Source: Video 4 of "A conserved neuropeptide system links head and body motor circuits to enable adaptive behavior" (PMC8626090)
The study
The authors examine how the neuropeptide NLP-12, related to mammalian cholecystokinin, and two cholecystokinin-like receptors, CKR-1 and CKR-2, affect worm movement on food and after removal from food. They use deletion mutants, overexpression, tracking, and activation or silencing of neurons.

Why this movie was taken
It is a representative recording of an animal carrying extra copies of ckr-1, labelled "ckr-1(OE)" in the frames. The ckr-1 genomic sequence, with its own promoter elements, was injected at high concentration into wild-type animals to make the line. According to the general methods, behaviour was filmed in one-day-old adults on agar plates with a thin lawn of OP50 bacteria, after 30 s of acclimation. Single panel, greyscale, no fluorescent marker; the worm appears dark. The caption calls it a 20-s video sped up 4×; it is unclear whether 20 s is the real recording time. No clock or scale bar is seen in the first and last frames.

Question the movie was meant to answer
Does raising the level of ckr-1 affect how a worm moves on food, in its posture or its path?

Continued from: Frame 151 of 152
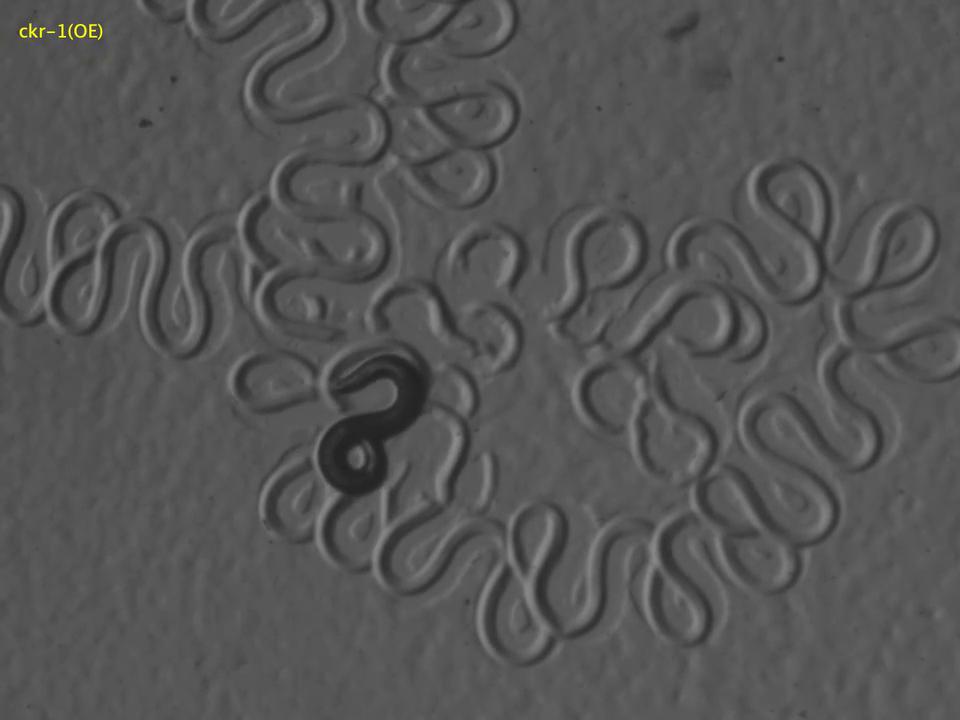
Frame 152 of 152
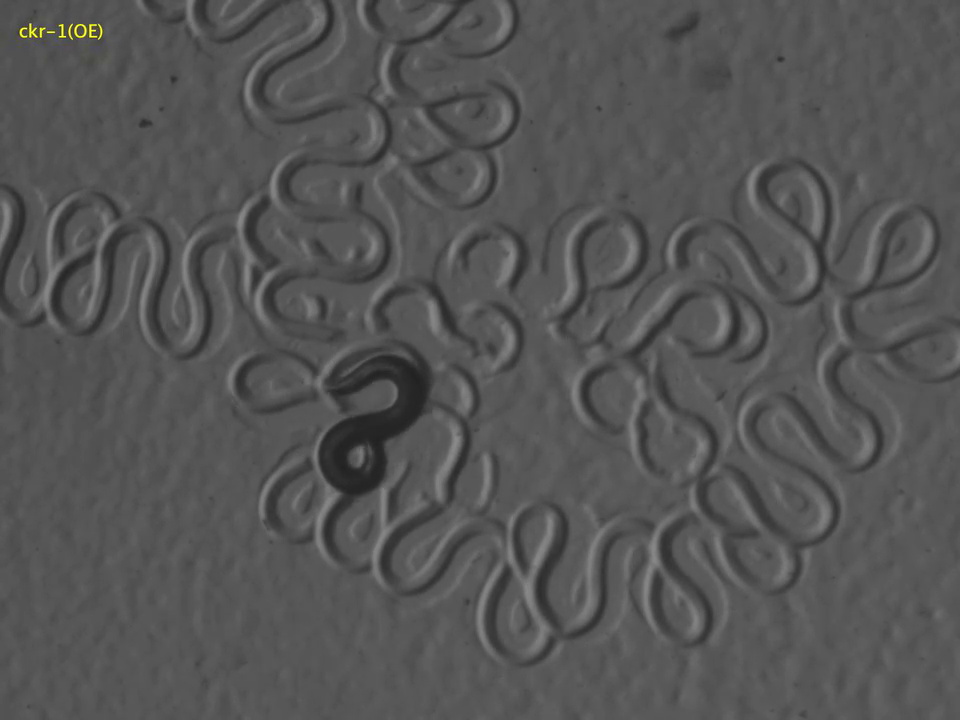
The worm is still backing up as the movie ends. Its slender tail moves a short way farther outward and the tip now meets the rim of the old ring, drawing that edge of the groove toward a point. The rest of the body barely shifts in this single-frame step, and the head and neck keep their tight curl against the midbody, with the central opening almost unchanged. The head coil is therefore being held, probably by continued one-sided muscle contraction, while the backward drive persists.

The tail is fairly straight behind its tip and heads across the rim, so the groove is not fully steering it.

No forward movement appears, so the possible omega turn stays unconfirmed. The movie closes on the deep looping seen throughout, consistent with stronger CKR-1 signalling but not proof of it.

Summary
C. elegans crawls by passing alternating dorsal and ventral muscle bends along its body. Head motor neurons set each swing, and command neurons select forward or backward travel. In other work, NLP-12 comes prominently from DVA, and CKR-1 is implicated in head motor circuitry including SMD (PMC13042019), so extra ckr-1 probably amplifies head bending.

No clock is shown, so times are frame numbers. The worm starts coiled (1) and drives its head a little deeper into the coil (20). It backs out tail first (from about 21; 39), swings its head to the other side while still backing, then resumes forward movement in an omega-like turn (58) that closes into a ring (71). Its head swings the opposite way and leaves the ring (74–75), forms another loop (94), then makes a brief, more open forward run ending in a tight head hook (113). It reverses again (from about 119; 132) and is still backing with its head tightly coiled at the end (151–152). Bends mostly hold their place on the lawn while the body slides through, so relay between segments largely works. Net travel is small: the worm's centre never shifts more than about a fifth of a body length.

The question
Partly. This ckr-1(OE) worm bends far more deeply than a shallow crawling wave, and its path is looping and meandering. Frames 1, 75 and 94 show coils or rings, 113 shows deep alternating bends and a head hook during forward crawling, and 152 shows looping during reversal. Its greatest end-to-end span is typically about two-fifths of its body length. In the paper's companion recording of a wild-type animal on food, the span is about four-fifths, the bends stay shallow and the worm travels onward. An animal overexpressing ckr-1 in SMD, in another companion recording, also bends deeply and loops, spanning about half its length, so SMD could be enough. The deep bends at 94–113 matter most, because wild-type worms also coil in omega turns and deeper delta turns (PMC5030097). Closed meanders in the lawn suggest the habit is longstanding, if this animal made them. The movie fits increased CKR-1 signalling, but single animals in separate recordings cannot establish causation, size of effect, or that SMD is responsible in this line.

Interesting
1. The tail also bends deeply during reversals (39, 132), sometimes more tightly than its groove. CKR-1 excess may alter body motor output too, since ckr-1 is also reported in some ventral cord cholinergic motor neurons (PMC13042019); NLP-12 acting through CKR-2 is another possibility. Moderate confidence in the bending, low in the cause. Test: restrict ckr-1 overexpression to SMD or to body motor neurons and measure tail curvature while backing, with and without CKR-2.

2. The head's tightest curl is not fully passed backward; the trailing bend is wider (94–113). Head drive may exceed what proprioceptive relay transmits. Moderate confidence, from one swing. Test: compare curvature along the body over time with wild type, and image SMD and B-class motor neuron calcium.

3. The worm reverses twice in a short recording on food, without a visible trigger (39, 132). Excess CKR-1 may promote a local-search state, as nlp-12 overexpression does even on food (PMC4148232), or deep self-contact may provoke reversals. Low confidence. Test: score reversal rates in many animals, and repeat in touch-insensitive mec-4 mutants.

